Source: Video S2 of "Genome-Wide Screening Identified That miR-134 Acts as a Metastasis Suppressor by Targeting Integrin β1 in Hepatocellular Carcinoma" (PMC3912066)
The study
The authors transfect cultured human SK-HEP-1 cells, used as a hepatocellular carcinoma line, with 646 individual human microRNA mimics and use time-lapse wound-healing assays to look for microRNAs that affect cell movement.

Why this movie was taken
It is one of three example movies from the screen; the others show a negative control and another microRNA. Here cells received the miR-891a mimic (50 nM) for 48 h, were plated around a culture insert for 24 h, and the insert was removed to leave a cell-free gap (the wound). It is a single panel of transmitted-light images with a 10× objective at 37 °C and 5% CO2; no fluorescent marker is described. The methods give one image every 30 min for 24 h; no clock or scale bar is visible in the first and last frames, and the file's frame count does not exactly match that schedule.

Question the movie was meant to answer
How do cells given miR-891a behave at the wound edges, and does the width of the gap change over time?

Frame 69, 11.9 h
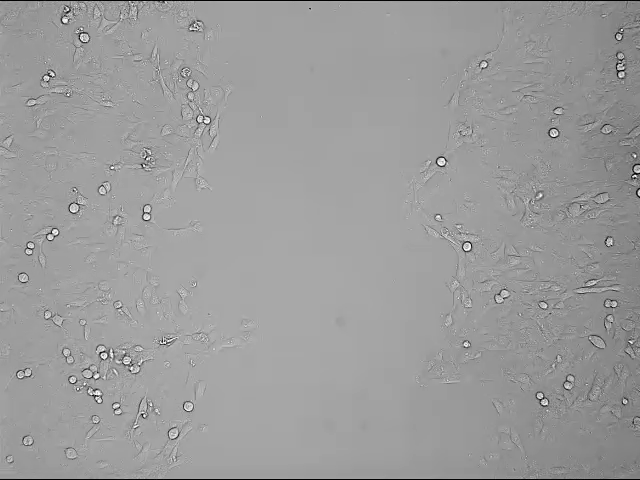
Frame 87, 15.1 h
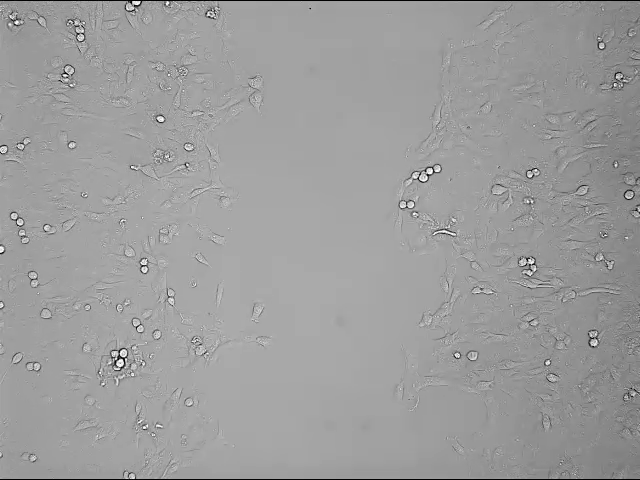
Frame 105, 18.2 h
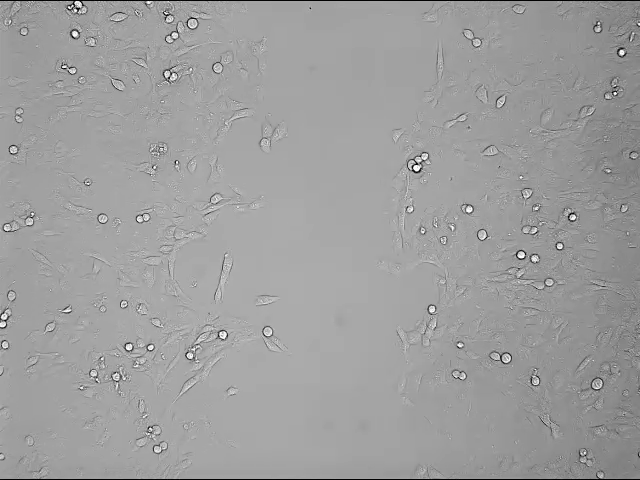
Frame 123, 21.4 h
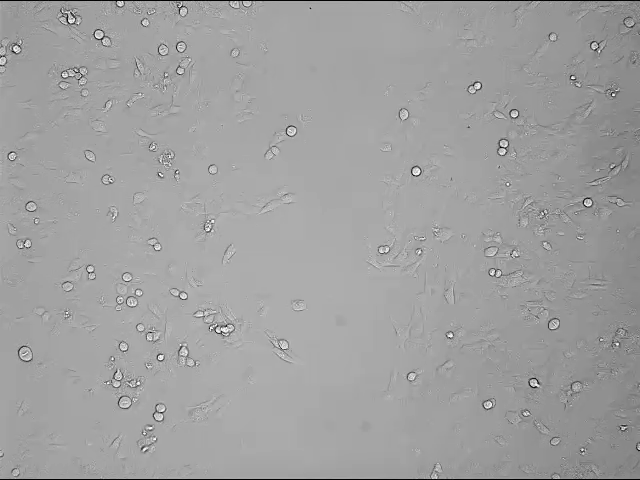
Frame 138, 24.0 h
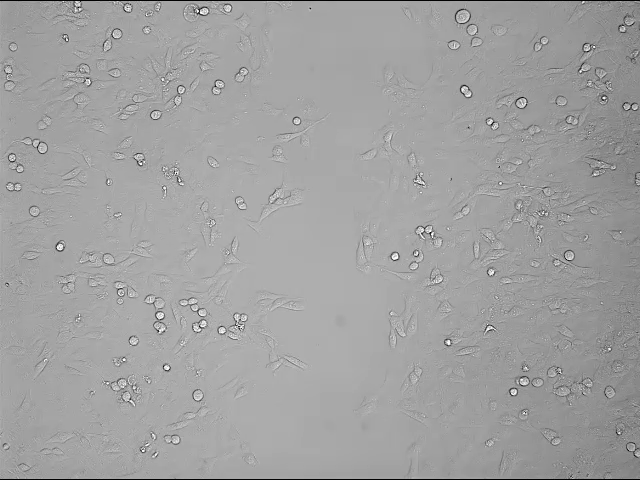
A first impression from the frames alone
The strand tip apparently divides twice only about 3.5 h apart. The notes record a round tip cell at 18.2 h becoming a pair by 18.9 h and two spindles by 19.3 h. The sheets show two spindles still at almost the same spot at 19.1, 19.8 and 20.5 h. A round cell is there at 21.4 h, and the spot holds four small round cells by about 22.4-22.6 h. If the two spindles are the daughters, both re-divided within roughly 3.5 h, far too short for a normal human cell cycle. Possible explanations: the first event was a reversible rounding next to a neighbour rather than a division; different cells moved into the tip; the first division was incomplete or involved cells with already duplicated DNA; or the later four round bodies are not all mitotic products. Each changes how roundness is read in this movie. Cell identity rests on position, so a swap is the leading alternative.

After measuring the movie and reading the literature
Neighbouring cells dividing in turn, probably not twice
At one spot on a wound edge, a cell that seemed to divide twice within about three hours is better explained as three side-by-side cells that each divided once: one of the two later dividers was clearly a different cell, and the other probably was.

What is missing comes first. There is no nuclear or lineage marker, images are about 30 min apart, and at frame 121 the border between two cells cannot be drawn. One of the three identities below is therefore inferred.

The first reader saw a round cell at the tip of the left strand split at about 18.9 h, then four round cells there at about 22.4 h, and asked whether both daughters had divided again. The file's 138 frames hold about 46 distinct images, and I used only those. All three round-to-pair events are there: A by frame 109, U by frame 127 and C by frame 129. U and C split about 3.0 and 3.5 h after A.

The two spindles are not simply A's daughters. In both images before A splits (frames 103 and 105), two flat spindles, B and C, already lie beside it. After the split the bundle holds four cells. C is visible in 10 of 10 distinct images from frame 97 to 123 and then divides. So at least one of the two later divisions belongs to a different cell, and the idea that both daughters divided again fails.

Whether U is B or a daughter of A is less certain. U appears where B lay four frames before the border was lost. Its rim area (82 square pixels) equals A's, against 66 and 58 for A's daughters. But a second size measure goes the other way: the bright interior of U nearly equals that of daughter A1, and rim areas overlap when the fit is started one pixel away. Daughter A2 also bulges at frame 117. I therefore treat size as weak support and lean on position and on the fact that a three-hour human cell cycle would be exceptional. I put about 0.88 on neither daughter dividing again and 0.07 on one doing so.

Look-alikes occur in both other movies. Of 10 candidate pairs viewed (7 control, 2 miR-134, 1 main), the later divider was a separate visible cell in 4, unclear in 6, and a clear re-division in none. The automatic proximity statistic missed the target events and is given no weight.

The source passages read and Figure 1 give no division timing; the only related step is a re-screen with a proliferation inhibitor. The nearest paper opened reports sister cells dividing a mean 2.3 h apart in a 19.7 h cycle. Whether A, B and C are relatives, and whether miR-891a matters, is untested. Three neighbours at one spot, probably one division each, is ordinary.

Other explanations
(a) One daughter of A re-divided as U about 3 h after birth while C divided independently: not excluded; helped by the lost border at f121, A2's bulge at f117 and the bright-interior area of U; opposed by position, rim area and the usual length of a human cycle. About 0.07. (b) Both daughters re-divided: contradicted by C's track (10 of 10 images). About 0.01. (c) A's first event was reversible rounding: one round body becomes two smaller touching ones while B and C remain visible. About 0.02; no nuclear marker, so chromosome segregation is untested. (d) A cell moved in unseen during a 30-min gap as U: about 0.02; it would also mean no re-division. (e) Repeated frames: present, but each state is in a different distinct image. (f) Late round bodies are dying cells: unlikely, they spread again by f133-138.

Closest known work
PMC6303304 (opened), nearest: MOLM-13 cells in micro-trenches, cycle 19.7 +/- 2.6 h, sister cycles differ by a mean 2.3 h and correlate (r = 0.85). Same: human cells of one group can divide a few hours apart, with a full cycle far longer than 3 h; it also warns that adjacent cells are misidentified on plain surfaces. Differs: leukaemia cells with known lineage; kinship of A, B and C is unknown. PMC10935907 (opened in part): human keratinocyte stem cells have shorter cycles than progenitors; the passages read gave no cycle near 3 h. PMC4206444 (opened): SK-HEP-1; no doubling time in the passages found. PMC5177773 (listed in a check, not opened): giant-cell cycle. Nothing is left as new.

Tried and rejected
First ring-fitting script returned nothing and was rewritten. The automatic proximity test found no excess over time-shuffled events (main 2 v 1.8; control 13 v 12.3; miR-134 19 v 19.2), but it missed all 3 target events, so it is no evidence either way. Bright-round-cell counts mix mitotic with floating cells. Final cell count (about 6) fits either reading. Size as a decisive test was dropped: the rim fit favours U as mother-sized, but the second measure does not.

